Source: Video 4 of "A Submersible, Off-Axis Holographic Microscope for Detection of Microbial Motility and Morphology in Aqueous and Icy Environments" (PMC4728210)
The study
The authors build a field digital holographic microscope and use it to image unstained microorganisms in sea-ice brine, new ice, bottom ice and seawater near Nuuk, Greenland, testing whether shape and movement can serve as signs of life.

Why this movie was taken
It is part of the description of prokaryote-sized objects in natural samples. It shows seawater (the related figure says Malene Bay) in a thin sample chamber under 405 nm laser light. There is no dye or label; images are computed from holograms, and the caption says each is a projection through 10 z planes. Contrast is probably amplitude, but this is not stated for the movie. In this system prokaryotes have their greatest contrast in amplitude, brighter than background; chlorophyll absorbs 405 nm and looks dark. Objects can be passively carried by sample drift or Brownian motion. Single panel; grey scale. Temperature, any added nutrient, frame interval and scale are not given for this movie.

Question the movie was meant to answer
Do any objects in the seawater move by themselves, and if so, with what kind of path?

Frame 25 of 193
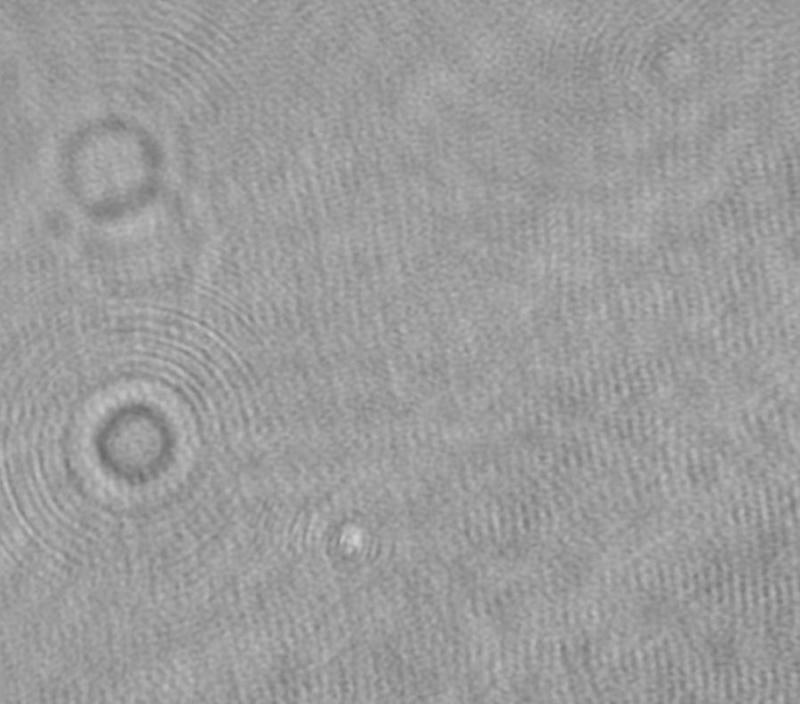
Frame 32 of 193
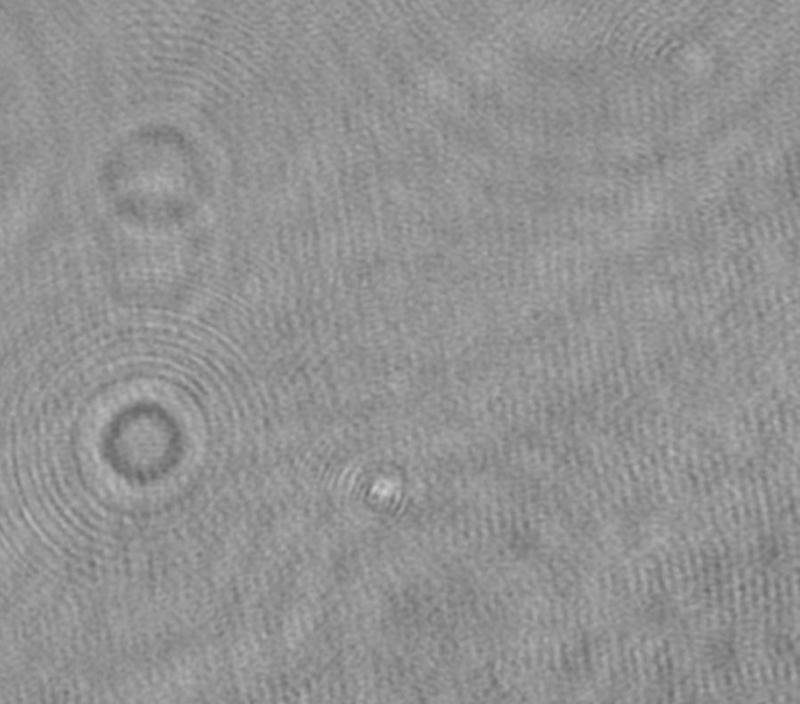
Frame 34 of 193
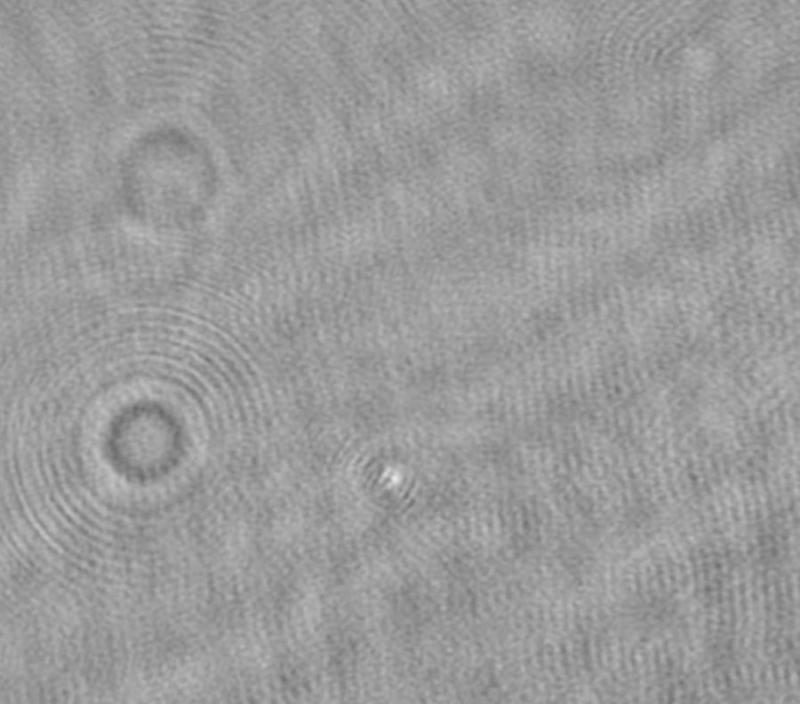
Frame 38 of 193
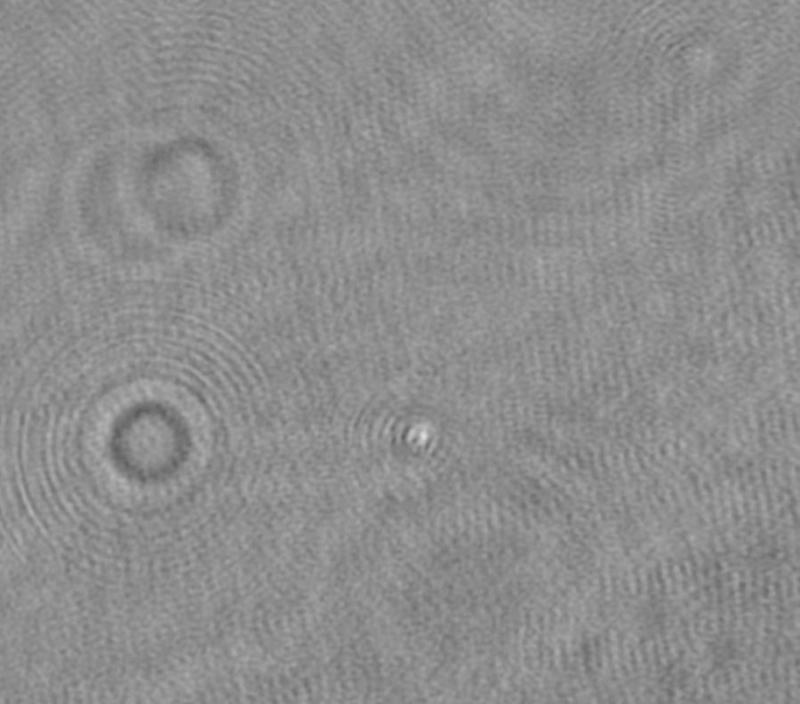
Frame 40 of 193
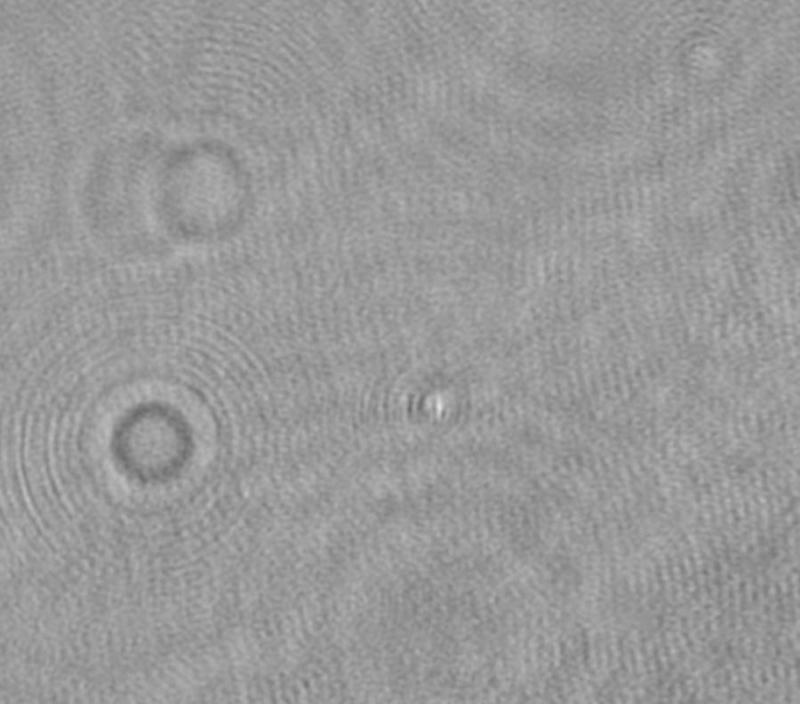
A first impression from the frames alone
The second ring follows a smooth one-sided arc, not a straight course. Seen: joined over the whole movie, its path enters going obliquely down, levels near frames 44-50, and leaves going obliquely up, a smooth total turn of very roughly 60-70 degrees with no stall or reversal. My notes called its course straight because each interval was short. The far spot and first ring do not show this curvature. Its ring size changes little for most of the path, so the arc lies mostly in the plane. Established: flagellated cells close to a wall can swim in circular arcs because body and flagellum counter-rotate. Inference: this could be a third motility style, slow curved swimming without turns; a curved flow at its depth is the main alternative.

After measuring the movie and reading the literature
An out-of-focus object travels along a wide arc
One out-of-focus object in Greenland seawater moves faster than every drifting particle measured and follows a smooth one-way curve; it is probably a slowly swimming cell, but a neighbouring swimmer also curves the same way, so there is no evidence for a new style of swimming.

The test that would settle this, passive particles at the same depth, cannot be run: no holograms are supplied. What follows concerns one object in one recording.

An out-of-focus object, seen as a dark ring, crosses the upper part of the movie. The first reader saw an arc, and that is right. Its heading rises at every step, and a circle fits about eight times better than a line. The turn was underestimated: movie S7 is the same recording in a wider field, and there it is 81-95 degrees.

It probably swims. In all 23 measured windows from five drifters, speed is below half that of the object. A neighbouring ring of similar size and the same fringe polarity is itself a reversing swimmer. Averaging its velocity across each of four reversal steps gives a background of -1.2 to +0.6 pixels per frame along x, never the object's 2.2. The same kind of analysis recovers the known drift from the bright zig-zag cell. A third similar ring hardly moves. 

Several results cut the other way. The neighbour made only two leftward runs, its vertical background is undetermined, and its net travel matches the object's. Passive drift fans in the same sense, by 23 degrees. A curved current keeps about 17%.

Why it curves is untested. The 'third style' idea is weakened because the neighbour bends the same way in two of three rightward runs while also reversing. That could mean a shared wall effect, a shared flow, or chance. Published circles near glass, 14.6 um, are much tighter than the approximate 75-125 um here. Rotational diffusion, an asymmetric flagellate, part of a wide helix, or chemotaxis are not excluded.

The paper does not mention this object: its text, Fig 7E and Fig 8E concern zig-zag cells. Yet its Fig 9B plots about a dozen tracks, most of them smooth arcs, in drift plus a serine gradient in brine, one going down then up as here. Outside the paper, the nearest result is the smooth 'meander' of P. aeruginosa. What is left as new is one unmentioned arc, with no independent repeat in S3, S5 or S6.

A side result matters more for readers: S4 is shown alongside Malene Bay seawater, but is a crop of the recording captioned as broth-fed and warmed to +4 C.

Verdict: arc confirmed, swimming likely, new style unsupported.

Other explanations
1. Curved or rotating flow carrying a passive object (about 17%). For: passive field fans in the same sense (23 deg), ring 3's net travel and run bending resemble ring 2. Against: all 23 passive windows are far slower; ring 3 is left behind or moves back while ring 2 passes (f18-38, f74-80); near-still ring of similar size.
2. Settling or rising particle (about 5%). Against: y-velocity reverses, main motion is along x.
3. Whole-sample drift changing with time (under 3%). Against: ring 1 and the left spot do not turn with ring 2.
Causes of the curve, if it swims; none tested:
- wall circling. For: near-still ring of similar size; shared bending sense with ring 3. Against: radius 75-125 um against 14.6 um cited near glass for P. aeruginosa.
- chemotactic steering, which the paper invokes for arcs in serine (Fig 9B). No gradient is described for this sample.
- rotational diffusion: right order of size (my estimate from established theory), but 7 of 7 same-sign increments fit it poorly.
- small eukaryote or part of a wide helix: compatible with the paper's ~5 um/s slow cells.

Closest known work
PMC4728210 (source, opened): Fig 9B, smooth one-sided arcs in drift plus a serine gradient. Same instrument and kind of track; differs in sample (brine) and imposed gradient.
PMC3909247 (opened in passages), nearest outside paper: P. aeruginosa 'meander' pattern, smooth motion with stretched bends and no sharp turns, beside zig-zag 'oscillation'. Differs: one cultured species, 3D tracks.
PMC5155295 (opened in passages): curved tracks near surfaces; cites mean radius 14.6 um near glass. Differs: tighter, known surface.
PMC12423643 (opened in passages): track curvature rises near walls for bacteria. Differs: cultures, wall distance measured.
PMC4659942 (opened in passages): 3D tracking of several bacteria including Vibrio; passages seen show no such arc.
PMC4438609, PMC5435708: abstracts only.
LEFT AS NEW: only that one object in this seawater recording made such an arc, and that the authors did not mention it.

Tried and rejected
Changing whole-sample drift as cause: rejected. Duplicate frames: present, cannot bend a path. Curved passive field: measured; explains about 23 of 80-95 deg at a quarter of the speed. Projections of S3, S5, S6, S7 for other arcs: none independent, but weak for faint rings. Dark spot before f160, blob2 after f116 and the upper-right spot before f29 tracked badly and were not used. Ring 3 was seeded by hand and refined by template; it is uncertain while overlapping ring 2 (f36-50), which includes the start of its first counted run. Depth from ring radius is only a rough guide. Searches for a reanalysis of this recording found none.

